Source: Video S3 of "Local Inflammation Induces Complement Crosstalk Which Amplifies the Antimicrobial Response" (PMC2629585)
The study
The authors mix bacteria with diluted human serum from healthy volunteers or infected patients, under "normal" (pH 7.4, 2.5 mM calcium) or "infection-inflammation" (pH 6.5, 2 mM calcium, mimicking local acidosis) conditions, and test how the serum proteins CRP and ficolins and the complement system act on the bacteria.

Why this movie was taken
It is a no-serum control for the movies with serum. Pseudomonas aeruginosa PAO1 carrying the plasmid pDSK-GFP, so that the bacteria express GFP (green), are in MBS buffer only (25 mM MES, 145 mM NaCl, pH 6.5, 2 mM CaCl2), the buffer used for the infection-inflammation condition. About 3 µl of the mixture was viewed by fluorescence microscopy (magnification 63×1.6). Single panel; images every 15 s for 30 min (120 frames). No clock is printed. Scale bar 20 µm.

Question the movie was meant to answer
What happens to the GFP-expressing bacteria, in number and fluorescence, over 30 min in this buffer without any serum?

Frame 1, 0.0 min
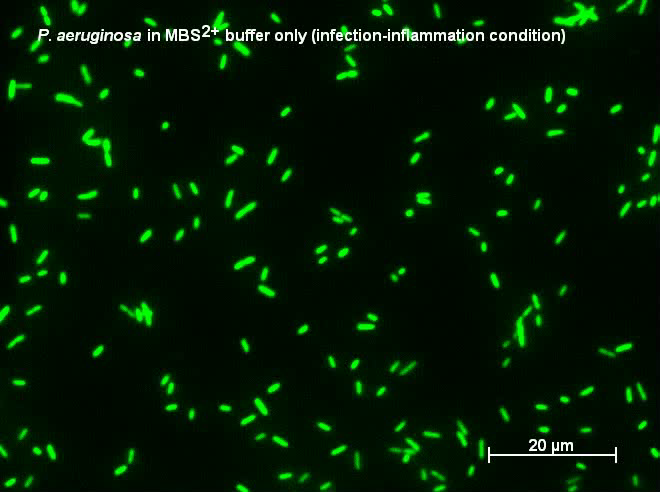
Each rod is a single Pseudomonas aeruginosa cell, a Gram-negative bacterium whose cytoplasm is enclosed by an inner membrane, a thin peptidoglycan wall and an LPS-bearing outer membrane. GFP made from the plasmid should fill the cytoplasm. It is too large to cross an intact inner membrane, so a bright cell reports a largely sealed envelope, though not by itself a living one. In serum, CRP and ficolins can bind microbial surfaces and trigger complement, whose membrane attack complex can perforate Gram-negative envelopes and let contents escape. None of those proteins is present here, so the control asks whether mild acidity, calcium, the lack of an obvious nutrient or repeated illumination alone costs the bacteria their GFP. Bacteria usually hold their cytoplasm near neutral, so pH 6.5 outside should quench little GFP while that control lasts.

At the start the population looks intact: well over a hundred rods, mostly about 1.5–4 µm long, fluoresce evenly against a dark medium. A few are dimmer, probably through uneven expression or lying slightly out of focus. Most are separate; some touch end to end, perhaps as recently divided sisters, and a few small clusters show that limited clumping exists without serum. One frame cannot reveal motility or growth.

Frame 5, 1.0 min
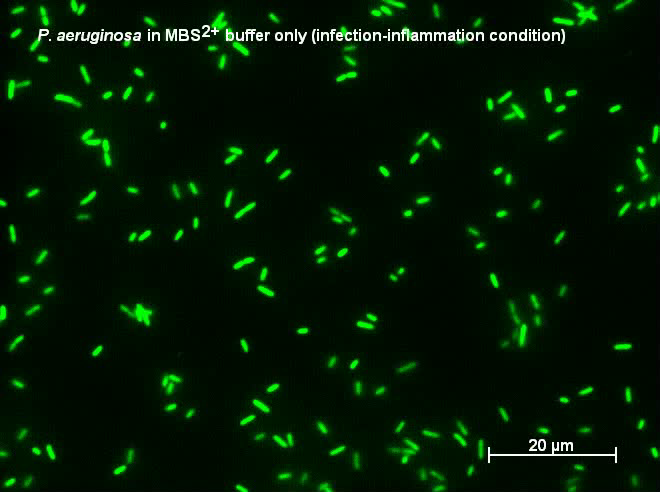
The bacteria keep their cytoplasmic GFP through this first minute, so acidic, calcium-containing buffer alone causes no abrupt, population-wide envelope failure. Most rods remain bright and well defined, and their number is roughly unchanged.

The population now separates into settled and mobile cells. Many rods and small groups keep their places, probably held on or close to the glass, while some short rods swing to new angles without travelling far, as expected for a loose or one-ended attachment. Most of the swinging rods turn the same way in a given exposure, 16 of 20 one way at 0.8 min and 16 of 21 the other way at 1.0 min. Independent Brownian jostling or flagellar motors would not do that, so small movements of the liquid probably drive much of it. Other cells leave as isolated newcomers appear, including several near the long rod at upper left; these arrivals are too sudden and detached to be division products. *P. aeruginosa* has a polar flagellum and can swim many body lengths per second, so swimming between exposures is plausible, but drift in the liquid is not excluded.

The loose group at lower right rearranges and some members dim from 0.5 min. Other already weaker cells dim at the same exposure, so a small focus change is likelier than lysis.

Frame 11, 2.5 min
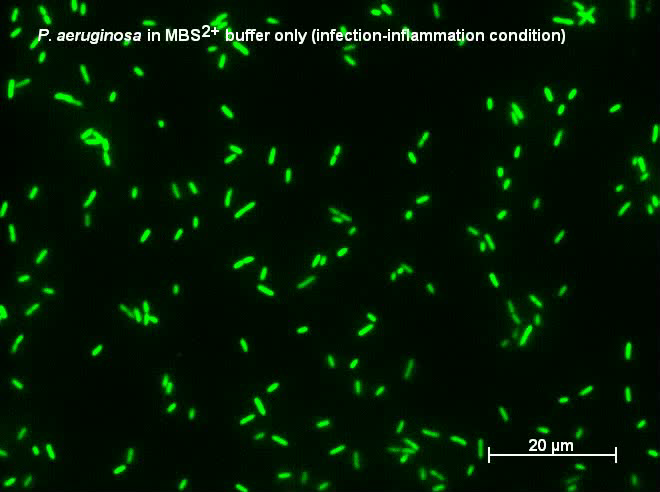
The settled bacteria stay bright and their number holds roughly steady, so 2.5 minutes of acidic buffer and illumination cause no visible population-wide loss of GFP.

Exchange between liquid and surface continues. Some cells appear for only one exposure, while others stay: one long rod settles by 1.5 min beside a small central group, and another stops alongside a short cell by 2.0 min. A two-lobed rod, probably a dividing cell or a joined sister pair, holds its place through 2.3 min and is gone by 2.5 min. A similar one then lies about 12 µm away, possibly the same cell after detaching.

Many loosely held rods have pivoted toward a similar long-axis direction, and they still tend to turn together: 18 of 24 swinging rods rotate the same way at 1.8 min. This strengthens the case for gentle flow in the thin liquid film over independent flagellar motors.

Contacts form and loosen: one chain folds more tightly while another cluster spreads, with no net clumping.

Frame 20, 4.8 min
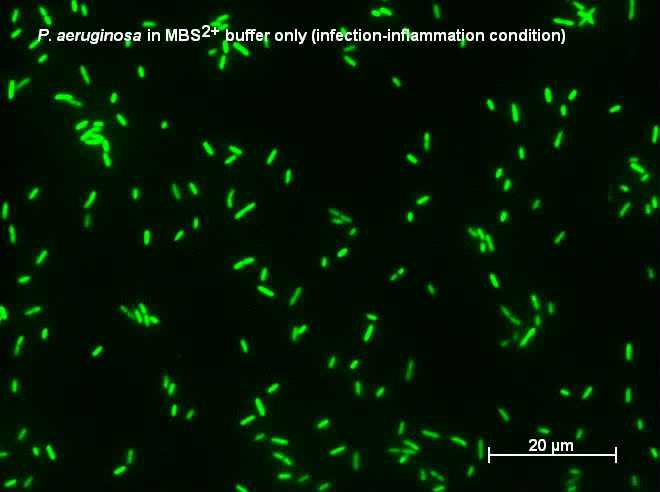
The bacteria keep their GFP through nearly five minutes in the acidic buffer. The settled rods stay bright and sharply outlined, and cells that leave are roughly balanced by arrivals, so nothing yet points to envelope damage or strong photobleaching. One barely fluorescent cell comes to rest at far right by 2.8 min; it is faint on arrival, so its low GFP is not a fading seen here.

Cell contacts are still being remade. The looped cluster at upper left gains members: short rods appear beside it at 3.0 min and pack against it by 3.5 min. Another small group gains a rod, while a trio elsewhere falls to a pair. Cells therefore can associate without serum opsonins, probably through chance collisions and weak surface adhesion. Recruitment this fast is not division.

The two-lobed rod has gone again by 3.0 min, supporting loose attachment; other visitors last a single exposure. Swinging rods still turn mostly together and reverse together, 18 of 22 one way at 3.5 min and 17 of 20 the other way at 3.8 min. Liquid movement therefore probably still drives much of the pivoting, although some neighbours lean different ways as each attachment resists differently.

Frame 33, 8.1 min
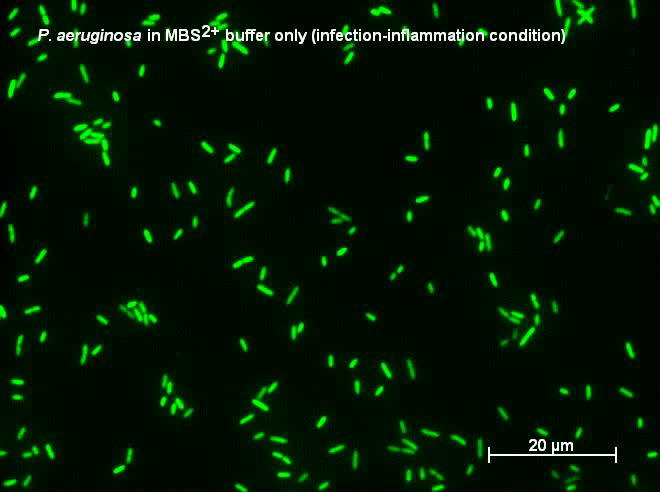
The bacteria still hold their cytoplasmic GFP after eight minutes in acidic buffer. Settled rods remain bright, the total stays roughly level, and even the dim rod at left keeps its faint signal after its bright neighbour leaves, so it shows no sign of progressive leakage.

Exchange with the liquid has slowed: about three cells now leave between exposures, against about seven in the first four minutes. The remaining pivoting no longer turns in a shared direction, so early liquid movement has probably settled and Brownian or flagellar swinging may account for more of what is left.

Surface exchange now adds cells to some groups. By 6.1 min, a bright rod lies across the small cluster left of centre, and by 6.6 min another settles beside it; both remain at 8.1 min. The group below also gains members, while two rods near the dim cell at 5.8 min are gone by 6.6 min. Contact with neighbours or glass probably helps some arrivals stay, without serum proteins.

The dim cell's neighbour has left by 7.1 min. A similar long rod appears farther down then, and another beside a short cell by 7.3 min. This could be one bacterium detaching and resettling, but its path between exposures is unseen.

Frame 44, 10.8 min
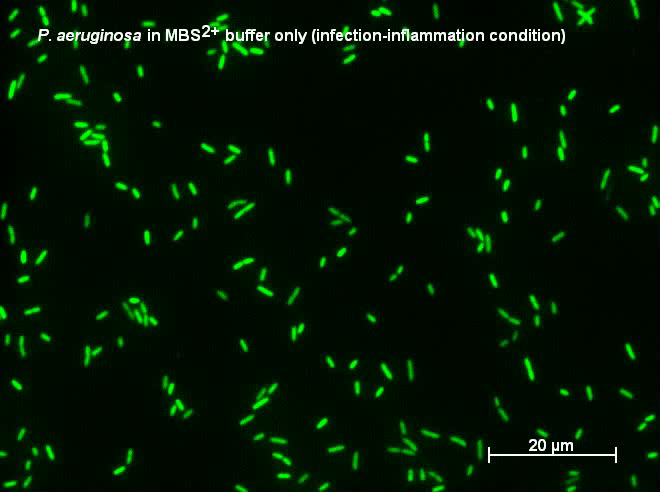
The bacteria's associations without serum prove reversible: the loose group at lower right gains a short rod by 8.6 min, then comes apart within one exposure at 9.3 min. Its long rod leaves, and a similar one lies about 5 µm away, probably the same cell detached and recaught on the glass. A short rod between them stays until 9.8 min, and the members left behind are the dimmer ones. The clusters at upper left and below left of centre also lose rods, which weakens my idea that contact with neighbours holds cells in place. In flow-cell studies, too, most *P. aeruginosa* that land on a surface later detach (PMC7042694).

Arrivals roughly offset these losses: one rod docks below another at upper right by 9.3 min and stays, while a visitor beside them at 9.8 min is gone by 10.1 min. Other rods keep pivoting in place, consistent with weak tethering.

GFP remains in nearly all settled cells, although the population has begun to dim slightly and together, by about 6% since 8.1 min, as slow bleaching would do. The barely fluorescent cell at right persists beside a newly settled bright rod. It has been faint since it arrived, so it gives no evidence of fresh leakage.

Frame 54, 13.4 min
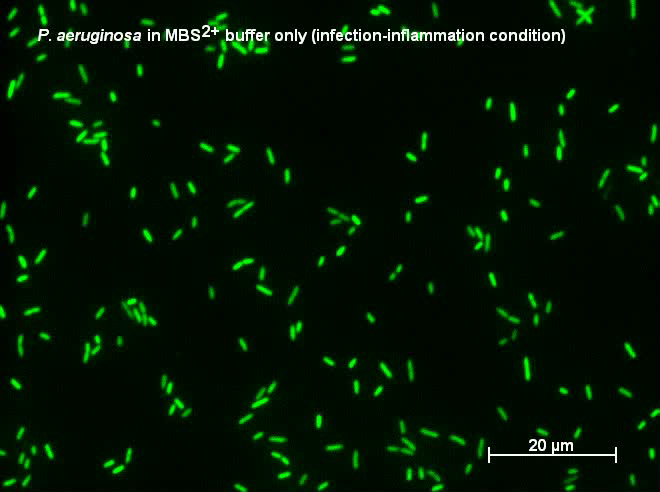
The bacteria keep their GFP past 13 minutes: settled rods stay bright, and both the dim cell at left and the barely fluorescent one at right persist without clear further loss beyond a slight shared dimming. Their envelopes still give no sign of leaking in acidic buffer.

Exchange has almost stopped by the end of this stretch: from 12.6 to 13.4 min no more than one cell leaves or arrives per exposure, and fewer rods pivot.

Before that, several groups gain members. A third short rod joins the pair near the bottom left by 11.6 min. By 12.6 min another docks against the pair above it, and a bright rod settles at the edge of the dimmer central group; all three remain at 13.4 min. That last recruit was probably the lone rod above the central group at 12.1 min, which touched its upper edge at 12.4 min. Other contacts fail: a short rod above the upper-left cluster is gone by 12.1 min, and one of the two rods below that cluster leaves by 11.1 min. Its partner stays and swings upright, so neighbouring cells can differ in how firmly they are held. Such variable, weak adhesion probably explains the roughly level total.

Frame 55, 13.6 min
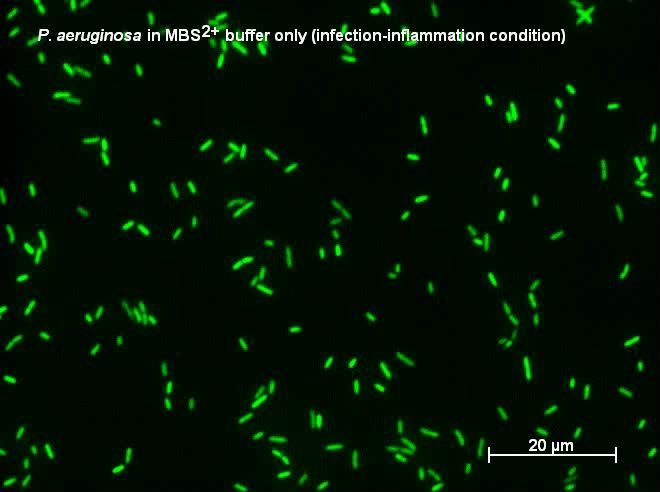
The bacteria are rearranged across the whole field within a single 15 s exposure. About 22 of some 154 cells or small groups are gone from their places and about 17 appear in new ones, where the exposures just before saw at most one of each. Many rods that stay also swing to new angles, in both directions. Even the firmly fixed cells shift together by about 0.1 µm. A change this sudden and widespread fits a jolt or surge of liquid that tears off weakly held cells, better than many cells choosing to swim off at once; a pause in recording cannot be excluded. Lysis would empty cells without moving their neighbours.

The upper-left cluster shows which contacts were weak: it falls from about seven rods to three, and the three left, including two joined end to end, stay almost exactly where they were, probably held on the glass. Recent recruits prove temporary too: the bright rod leaves the edge of the central group, the trio near the bottom left drops to two, and the barely fluorescent cell at right is gone. Elsewhere bright rods arrive, joining the pair right of the upper-left cluster, settling beside an upper-left long rod and packing alongside an upright short cell near the bottom. These exchanges keep the total roughly level, and the settled cells retain their GFP.

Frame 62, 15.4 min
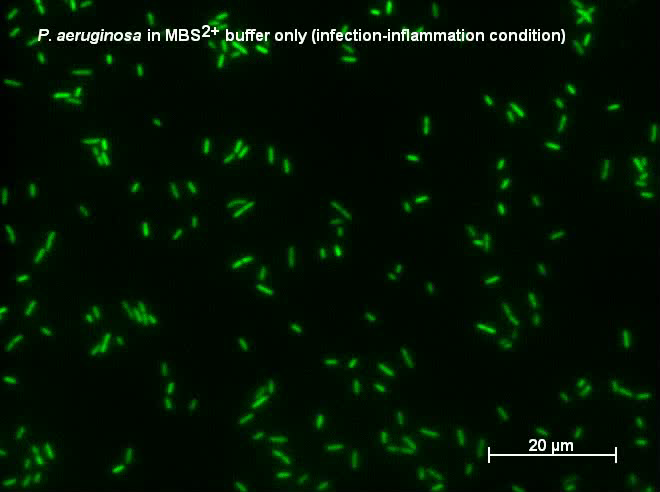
The bacteria settle again after the field-wide disturbance. About ten cells still leave and ten arrive per exposure at 13.9 and 14.1 min, some of them smeared as they swim or drift during the exposure, but from 14.4 min exchange drops sharply and then stays at about one cell or fewer. The disturbance therefore released loosely held cells for a short time; it did not start lasting motility.

The upper-left cluster partly rebuilds: an end-to-end pair packs against its anchored pair by 14.1 min and stays, so the breakup left a usable docking site. Below and to its left, a trio falls to two rods end to end by 14.4 min. A long rod moves in steps, probably as one bacterium: beside the bottom-left pair at 14.1 and 14.4 min, at that pair's tip at 14.6 min, alone about 9 µm away at 14.9 min, beside a short rod at 15.1 min and touching it at 15.4 min.

All cells look about a third dimmer at 15.4 min, but this is probably not GFP loss. Lone, clustered and already faint cells fade together within 15 s and blur, while the total light in the field falls only about 4%. Leakage should strike cells at different times and bleaching should build gradually, so a focus shift is likelier. Rods keep their shapes and numbers stay roughly level, but the next exposures must show whether brightness returns.

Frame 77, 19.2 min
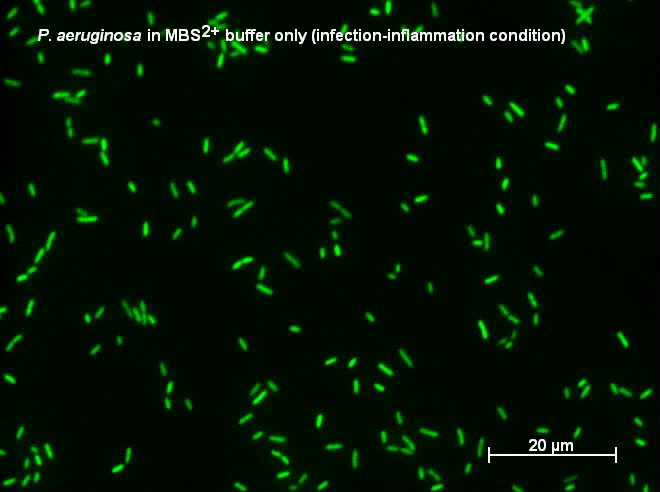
The bacteria regain sharp fluorescence by 16.1 min, at about 97% of the level just before the fade and in settled and already faint cells together, so the fade at 15.4 min was a focus lapse. Leaked or bleached GFP would not return so quickly across the whole population. A slow shared dimming then resumes, about 7% by 19.2 min, as expected of bleaching, and no wave of cells emptying is seen.

The population has almost stopped exchanging with the liquid: from 16.1 to 19.2 min only about three of some 155 cells or groups leave and three arrive. What continues is short-range movement of a few loosely held cells. A short rod docks on a lone cell at far left at 15.9 min and bridges it to the end-to-end pair by 16.1 min, making a chain of four that persists; this is docking, since division could not add a separate cell so fast. In the upper-left cluster, the docked end-to-end pair peels away at 17.6 min, passes the outer end of a neighbouring rod by 18.2 min and lies above it by 18.4 min, so it probably pivots around that neighbour instead of swimming off.

A long rod leaves the lower-left group after 17.1 min: it stands at the group's upper edge at 17.4 min, touches the dim cell end-on at 17.6 min and lies alongside it by 18.4 min. This is probably one bacterium relocating about 14 µm.

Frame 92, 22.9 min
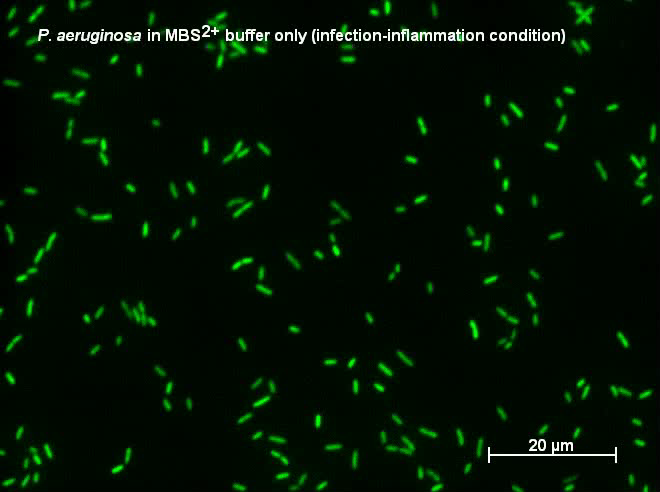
The bacteria remain almost entirely settled: nearly every rod at 19.2 min can still be found at 22.9 min, with only two or three arrivals or losses, so the quiet that followed the disturbance at 13.6 min continues. Free cells may have settled, drifted off or become less motile as energy or oxygen runs low in the thin film; the frames cannot separate these. GFP persists in settled and faint cells while all dim slowly together, by roughly a tenth, so this calmer surface does not reflect envelope damage.

One rod at the edge of the small group near the bottom centre is an exception. It is among the brightest there until about 19 min, then loses about 30% of its peak by 22 min while its neighbours change little. It may be tilting away from the glass or losing GFP on its own; the frames cannot tell.

Attachment is still uneven. At 21.7 min several loose rods swing or shift within one exposure while neighbouring groups barely move. They turn in both directions, so this is only weak evidence of another liquid disturbance. At the same time, a short rod leaves its place right of the upper-central trio and a similar one lies about 5 µm below, probably the same cell recaught. The long rod beside the dim cell at left slips from side contact to end-on, showing how weakly they adhere.

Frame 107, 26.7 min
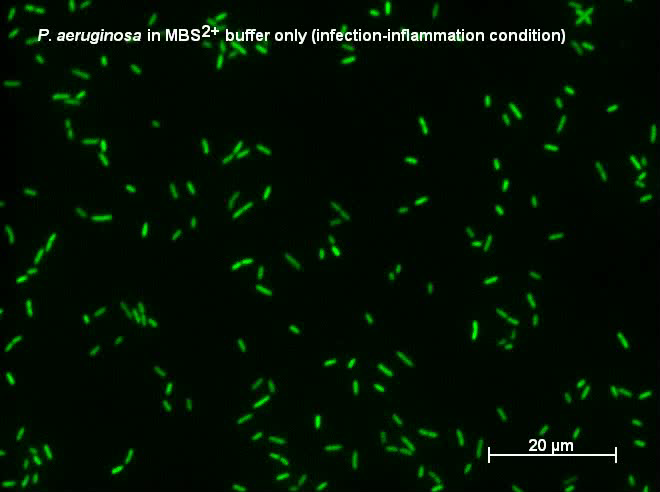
The bacteria stay almost entirely settled and keep their GFP. Nearly every rod can be matched from 22.9 to 26.7 min, so neither the buffer nor the illumination has visibly opened their envelopes. The population dims by a further 6% or so with outlines just as sharp, which fits bleaching better than focus. The dim cell at left persists. The fading rod near the bottom centre falls further, to about half its earlier peak, but keeps its place and shape.

Turning on the spot now dies away: about one rod in ten swung noticeably between exposures before 23 min, but fewer than one in fifty after about 24 min. Near the upper-left trio, two separate short rods and an end-to-end pair rotate in the same direction between 23 and 24.2 min, then largely hold their new angles. Below right, a rod swings away from its longer neighbour by 24.7 min and also stays. Firmer attachment along the cell's side is a likely reason; *P. aeruginosa* tethered by its flagellum on antibody-coated glass often stops rotating and lies down along its long axis within 5–15 min (PMC6855561). Falling motility or calmer liquid could contribute.

No rod clearly elongates or splits, as expected for cells in buffer with no obvious nutrient, so the steady number probably reflects little growth as well as no visible lysis.

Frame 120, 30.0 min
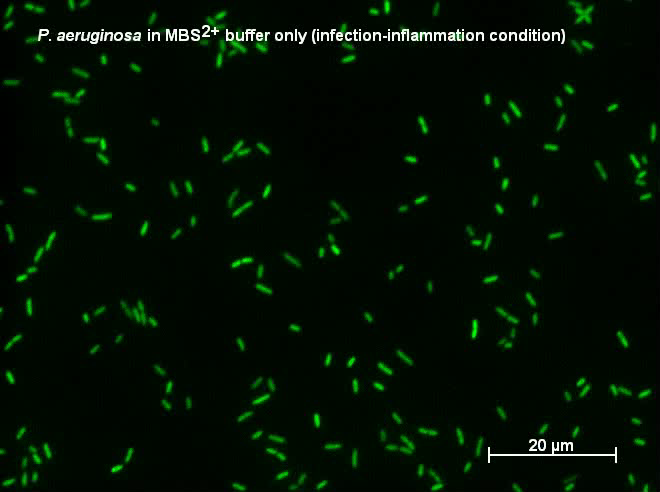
The bacteria end the half hour whole, fluorescent and present in roughly steady numbers. From 26.7 to 30.0 min nearly every rod can be matched, and the clusters and end-to-end chains keep their members. Even pivoting has almost ceased: in most exposures no rod, or only one of about a hundred, swings noticeably. An exception is one short rod in the lower centre, which swings from lying flat to upright by 27.2 min while its close neighbours hold still, so this turn fits Brownian or flagellar movement of a single weakly attached cell better than shared flow.

The rods are clearly dimmer at the end but no less sharp. Settled cells keep a median of about three quarters of the light they gave at 16.1 min, and bright and dim cells lose similar fractions, so bleaching is likelier than focus or leakage of individual cells. The dim cell at left persists, while the one fading rod near the bottom centre stays dimmer than its neighbours.

Mild acidity, calcium and repeated illumination therefore did not visibly strip the cells of GFP, so a faster or cell-by-cell loss in serum under the same imaging would point to serum components. Retained GFP shows largely sealed envelopes; it does not prove that every cell is alive.

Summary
*P. aeruginosa* cells keep cytoplasmic GFP behind their inner membrane, so a bright rod reports a largely sealed envelope, though not necessarily a living cell. With no serum, and so no added CRP, ficolins or complement, the bacteria remained whole, fluorescent rods for 30 minutes. What changed was their contact with the glass and with each other. In the first four minutes about seven cells left between exposures, roughly balanced by arrivals, and loosely held rods swung mostly in a shared direction, which points to moving liquid. Exchange then fell, to about three cells per exposure by 8 min and one or fewer by 13 min. At 13.6 min a single exposure displaced cells across the whole field, about 22 leaving and 17 appearing, probably through a jolt or surge of liquid; the upper-left cluster fell from about seven rods to three, and an end-to-end pair docked there by 14.1 min. From about 14.6 min nearly every rod could be matched to the end, and turning on the spot died away after about 24 min. A population-wide fade at 15.4 min reversed by 16.1 min and was a focus lapse. No rod clearly grew or divided, as expected in buffer without an obvious nutrient.

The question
The bacteria neither disappear nor abruptly lose GFP in this buffer. Automated counts of cells and small groups stay near 150–165 from start to end, first because departures are offset by arrivals and later because turnover is low. Their fluorescence does decline: the displayed brightness of the cells falls by at least a third over 30 min, gradually, in nearly all cells and without loss of sharpness, which fits photobleaching. The paper's other buffer-only movie (TBS, normal condition) dims by a similar order, about 30%, and also keeps its cells (57 to 56), so acidity is not needed for the dimming. By contrast, the same counting finds about 73 objects falling to 4 in the movie with patient serum, so a loss of that kind would have been detected here. One settled rod fades about twice as much as the rest after 19 min, by tilt or by its own GFP loss. The movie answers clearly for number and for the absence of abrupt GFP loss, but not for slow leakage hidden within bleaching, for viability, or for lysis hidden by early exchange.

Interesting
1. The bacteria exchanged places less and less, apart from the burst at 13.6 min, and later stopped pivoting. Settling of the liquid, firmer attachment, depletion of free cells, or falling motility as oxygen or energy runs low could each contribute; tethered *P. aeruginosa* can stop rotating within 5–15 min (PMC6855561). I am confident of the slowdown, but not of its cause. Faster imaging of wild-type and flagellum-deficient cells in a sealed, still chamber, with and without oxygen supply, would help.

2. The bacteria clustered reversibly without serum, and cells returned to a pair that stayed anchored. Weak cell-cell adhesion could be responsible, or simply chance meetings at the glass. I am confident of the turnover, but only guessing at favoured docking sites. Comparing docking with simulated random arrivals, and testing pilus mutants and calcium-free buffer, would separate these.

3. Faint cells persisted beside bright ones for long periods, the dim cell at left to the end and a barely fluorescent one at right from its arrival by 2.8 min until it left at 13.6 min, so low GFP need not mean recent damage. Differences in plasmid copy number or expression are likely, but earlier leakage or focal depth is possible. I am moderately sure the variation is biological. A chromosomal GFP strain, propidium iodide and z-stacks would test this.

